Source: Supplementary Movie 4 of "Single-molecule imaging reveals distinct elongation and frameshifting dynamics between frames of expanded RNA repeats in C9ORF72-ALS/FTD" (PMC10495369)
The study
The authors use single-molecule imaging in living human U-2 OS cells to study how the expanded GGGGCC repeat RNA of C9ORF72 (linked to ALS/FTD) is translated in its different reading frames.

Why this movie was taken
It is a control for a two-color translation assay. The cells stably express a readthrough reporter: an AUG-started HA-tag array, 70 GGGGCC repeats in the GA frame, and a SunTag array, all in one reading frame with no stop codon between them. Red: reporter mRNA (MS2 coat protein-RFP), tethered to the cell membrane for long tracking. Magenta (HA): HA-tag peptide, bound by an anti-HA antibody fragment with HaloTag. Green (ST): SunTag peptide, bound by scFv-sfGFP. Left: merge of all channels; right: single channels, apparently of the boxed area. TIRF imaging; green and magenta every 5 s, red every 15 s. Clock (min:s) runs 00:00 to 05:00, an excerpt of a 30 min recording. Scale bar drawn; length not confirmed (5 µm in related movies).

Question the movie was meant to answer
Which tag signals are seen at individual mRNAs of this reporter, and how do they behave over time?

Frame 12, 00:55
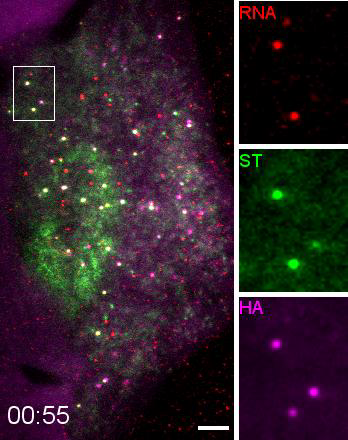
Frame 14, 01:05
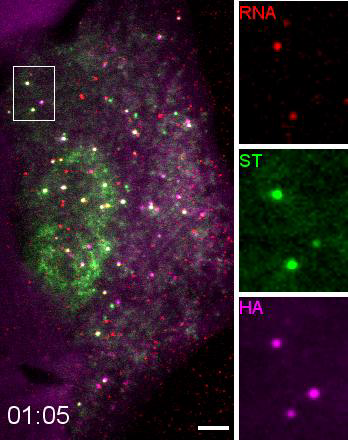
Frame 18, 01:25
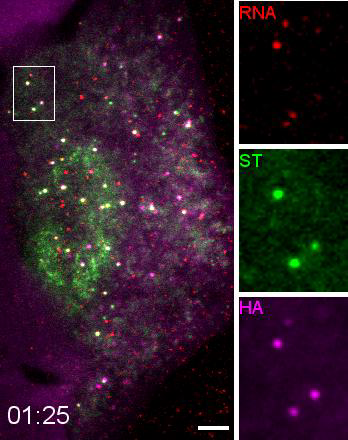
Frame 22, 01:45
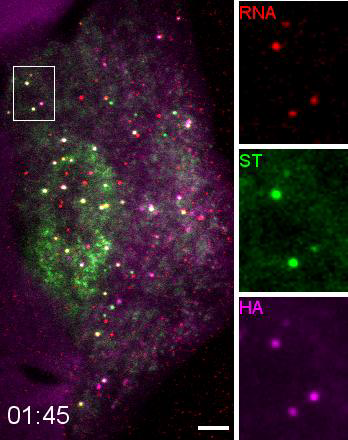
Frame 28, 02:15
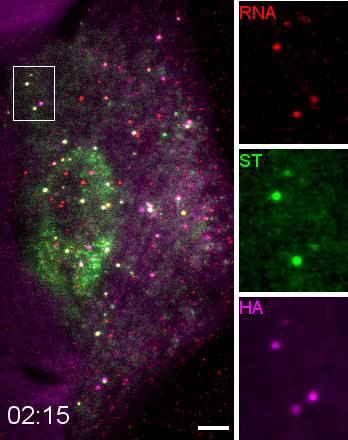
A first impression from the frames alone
A silent mRNA switches on: HA first, then a slow SunTag build-up over nearly flat HA. Seen: RNA is present without tags at the start. HA becomes detectable around 01:05-01:25, SunTag follows around 01:20-01:45, and SunTag then grows to a bright spot by about 04:00 while HA stays faint. Known: the AUG-HA-GA repeat-SunTag order predicts HA before SunTag on each in-frame chain. Inference: one or a few pioneer ribosomes crossed the repeat in frame and elongated through SunTag, so this one molecule may time a repeat crossing. The final SunTag-rich state is odd for an AUG-started reporter, where every chain should carry HA. Low HA-probe occupancy or extra initiation in or near the repeat after the first round could contribute.

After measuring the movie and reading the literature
One silent mRNA lights up, HA then SunTag
One tethered mRNA in one cell starts with almost no tag signal, gains a faint HA signal and, roughly a minute later, a steadily growing SunTag signal, which fits one or a few ribosomes starting on an idle message, although the cause was not tested.

What is missing comes first. The cause could not be tested: the files hold no drug run-off for this reporter, no single-protein calibration, no in-frame no-repeat control and only 5 of 30 minutes. The one quantitative check on repeat crossing came out against a simple reading.

What is seen, in 1 of 1 molecule measured in the insets, is an mRNA near the top of the box switching on. The RNA is there from the first frame. SunTag is indistinguishable from background through frame 14 and then climbs almost linearly until it clips. HA is dim but appears earlier: its mean over the first minute exceeds all 45 empty places while SunTag is at zero. So HA was probably not absent at the start, with the caveat that the panel label is close by. Zero-baseline fits give a lag of 29-73 s. Fits with a free baseline gave none, because the early HA then counts as background. The order is well supported, the size of the lag less so. Across the cell, 3 of 19 late SunTag gains show HA ahead, this one included; the rest are joint, noisy or SunTag with little HA.

The simplest biology, inferred, is an idle message resuming translation: ribosomes start at the AUG, expose HA, cross the GA repeat in frame and spend minutes making SunTag. At the paper's 3.6 amino acids per second a 24-copy SunTag takes roughly 160 s, close to the ramp.

Two inferences go too far. This molecule does not time repeat crossing: at least 356 amino acids lie between first HA and first SunTag epitope, needing 99 s or more, longer than measured. HA may have begun before the clip, or its slowly exchanging probe may lag; starts inside the repeat remain a minor possibility, though the paper counts SunTag-only events at 0.1% here. And the SunTag-rich end is not shown to be odd: a first round should look so, gains are unknown, SunTag clips, and two neighbours lose HA meanwhile.

Merging is unlikely because the gain is gradual, though I could not track the dim speck nearby. Axial movement is unlikely because RNA was bright throughout.

Silent mRNAs switching on with slow SunTag ramps, even from single ribosomes, were published in 2016. The source paper's Suppl. Fig. 2 shows this reporter only at 5-minute intervals; its Fig. 2e has the same ramp in a frameshift reporter, and its authors told a reviewer that tag delays are hard to read with several ribosomes. None of three other movies carries this reporter. The event is real and of limited novelty.

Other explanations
1. Internal (RAN) initiation in or near the repeat adding SunTag without HA: about 10% as a main contributor. For: lag shorter than 99 s, SunTag-rich end. Against: HA leads and persists; SunTag-only events 0.1% in this reporter, about 2% in the RAN control. A minor contribution is not excluded.

2. Nearby particle merging with the RNA: about 5%. For: a dim SunTag speck about 17 inset pixels to the right in frames 1-10 is gone by 11-14 (a check image); my attempt to track it failed because the search locked on the brighter neighbour. Against: the target then rises smoothly over about 150 s, with no step.

3. RNA moving into the TIRF field: about 4%. For: RNA rises up to 1.5-fold late. Against: RNA is bright throughout and channels do not scale together.

4. HA probe bleaching or slow exchange flattening HA: a likely modifier of the flat HA, not of the onset. Two box neighbours lose 27% and 46% of HA while cell mean HA is 58.6 to 58.3. HA frankenbody half-recovery is 141 s.

5. Compression, label ringing or contrast artefact: about 6% for the earliest HA only; not for the SunTag rise or HA after frame 15.

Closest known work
Nearest: PMC4889334 (Yan 2016; opened at passages): silent tethered mRNAs switch to translating, polysomes build up, and single ribosomes give a SunTag rise, plateau and abrupt loss at about 3 codons/s. Same: silent-to-translating onset with slow SunTag ramp. Left as new: only an upstream HA tag and a GGGGCC repeat in front of SunTag, on one mRNA.

PMC10495369 (source; opened): Fig. 2e, SunTag ramp over HA. Differs: frameshift reporter, HA already on.

PMC6610143 (HA frankenbody; opened at passages): HA probe used with SunTag on two mRNA species; slow exchange. Differs: tags on different mRNAs.

Searches returned no closer paper in the open subset; other hits seen as abstracts only. Two-tag papers I recall were not retrievable, so absence is not shown.

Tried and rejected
- Photometry with a free baseline: onsets of HA and SunTag not separable. Set aside, not erased: stacking showed HA in the supposed baseline.
- Merge-panel HA: spot coordinates identical in green and blue, consistent with colour-compression leakage. Used only as wide-aperture sums.
- Cell-wide search for more onsets: 3 of 19 with HA ahead, target included; too noisy to time.
- Tracking the dim SunTag speck: failed, locked on the bright neighbour.
- Movie 5 ramp timing: peak values contaminated by overlaid markers.
- Late SunTag plateau as end of synthesis: rejected because of clipping.

